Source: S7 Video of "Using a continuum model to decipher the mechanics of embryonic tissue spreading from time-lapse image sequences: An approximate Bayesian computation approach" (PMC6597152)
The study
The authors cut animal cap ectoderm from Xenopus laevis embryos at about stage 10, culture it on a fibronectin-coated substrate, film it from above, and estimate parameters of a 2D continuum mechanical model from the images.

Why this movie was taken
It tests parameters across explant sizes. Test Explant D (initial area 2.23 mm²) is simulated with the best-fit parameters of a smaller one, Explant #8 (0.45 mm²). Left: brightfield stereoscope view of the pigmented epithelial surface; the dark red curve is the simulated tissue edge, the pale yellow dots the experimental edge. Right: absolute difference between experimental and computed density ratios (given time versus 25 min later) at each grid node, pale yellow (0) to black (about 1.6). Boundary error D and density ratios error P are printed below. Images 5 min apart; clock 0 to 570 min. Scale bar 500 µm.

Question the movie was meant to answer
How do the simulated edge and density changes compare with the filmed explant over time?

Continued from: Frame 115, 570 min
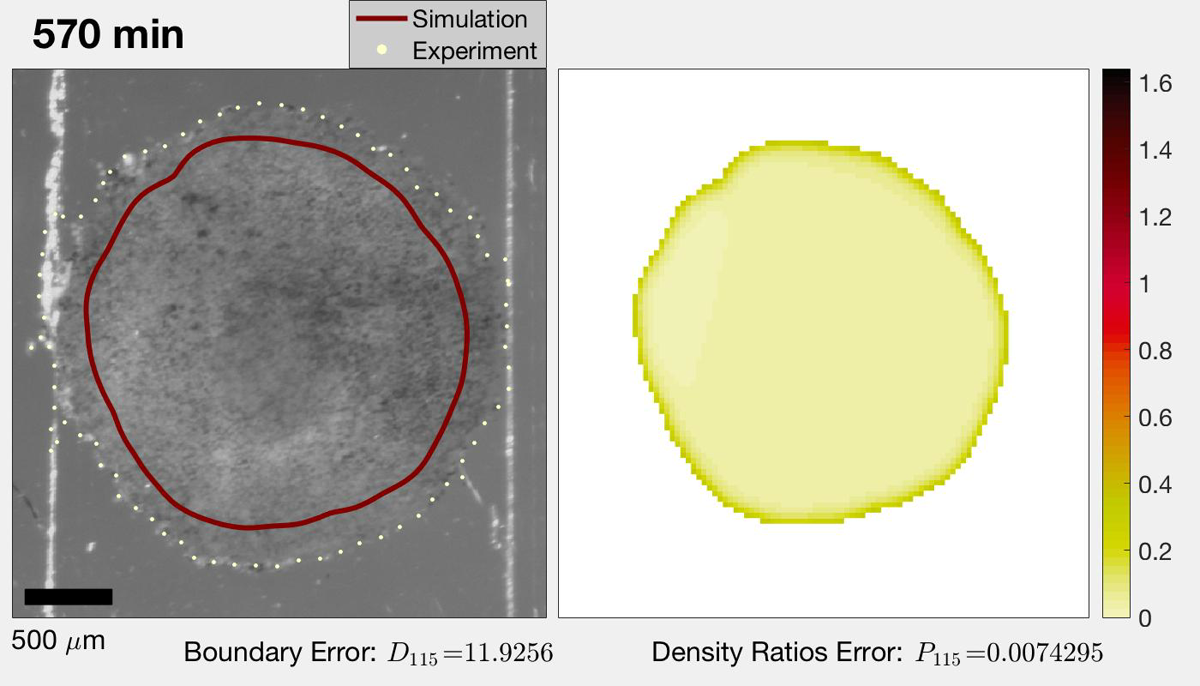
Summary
The explant couples a pigmented epithelium to deep cells beneath it. In other work, deep cells grip fibronectin and pull the margin outward, while tissue stiffness and substrate adhesion resist. Here the sheet spread throughout without visible tears, from about 1.75 mm top to bottom at 0 min to 1.9 mm at 150, 2.1 mm at 300, 2.3 mm at 445 and nearly 2.7 mm at 570 min. Central pigmented cells stretched from the first minutes, by 3.5 to 4% in area per 25 min, slowed to about 2.7% between 125 and 200 min, then rose to about 4% or slightly more from 300 min onward. The pigment paled steadily but kept its broad pattern, so cells probably flattened and stretched together, with junctions passing marginal load inward; deep-cell rearrangement may contribute but is not visible.

Spreading was uneven at first. By 150 min, cells opposite the dark pigment mostly led the simulated edge, while those beside it lagged. A ragged fringe, probably of deep cells, formed on the leading side by 300 min. Between 290 and 370 min the lagging side advanced faster and crossed the simulated edge. By 445 min nearly the whole margin was ahead, and by 570 min a paler band lay outside the simulated edge all around.

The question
The movie answers this partly. The boundary comparison is clear: after an opening jump of the simulated edge that the tissue did not make, agreement is close up to about 150 min (error 2.1), diverges locally by 300 min (3.5), and fails widely at 445 (5.4) and 570 min (11.9). From top to bottom the tissue widened about 50%, the simulation about 28%. The simulation also kept its upper-left indentation, which the tissue filled. Tracing errors and substrate scratches make individual values uncertain, but not the final lead at top and bottom.

Density mismatch is always highest at the margin, but its overall error more than doubles, from 0.0033 at 30 min to 0.0074 at 570, and almost the whole interior rises by one small colour step by 260 min. That faint interior mismatch fits real tissue stretching up to twice as fast as the simulation, about 4% against 2% in area per 25 min. Low density error is therefore weak support, because 25-min ratios hardly register accumulated lag. One explant cannot separate size dependence from explant-to-explant variation; a smaller explant in another movie of this study also outran its simulation late.

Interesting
1. The real margin speeds up, from roughly 0.5 µm/min per edge before 150 min to 1.3 after 445, while the simulated edge slows. The interior does not accelerate after about 350 min, so part of the marginal gain simply reflects a larger sheet stretching at a steady fractional rate. Traction may also build, or tissue may soften or rearrange. I am confident of the trend, not its cause. Traction force microscopy with repeated stiffness measurements would distinguish these.

2. Side-to-side differences in spreading fade with time. Cells beside the dark pigment may engage fibronectin later, or lie in thicker tissue. I am moderately confident of the early lag, despite tracing offsets. Confocal imaging of membrane-labelled explants, with thickness and lamellipodia measured around the margin, would test this.

3. A few small dark spots on the upper-left side stay almost still while the surrounding epithelium flows outward past them at about 0.5 to 0.7 µm/min. One holds its place from the start; another moves out with the sheet until about 150 min, drifts slightly back, then stops. They are therefore unlikely to be cells joined into the epithelium; they could be debris above or below it, or deep cells stuck to the substrate. I am confident that they slip relative to the sheet, not of what they are. Confocal sections with membrane, F-actin and caspase markers would tell.

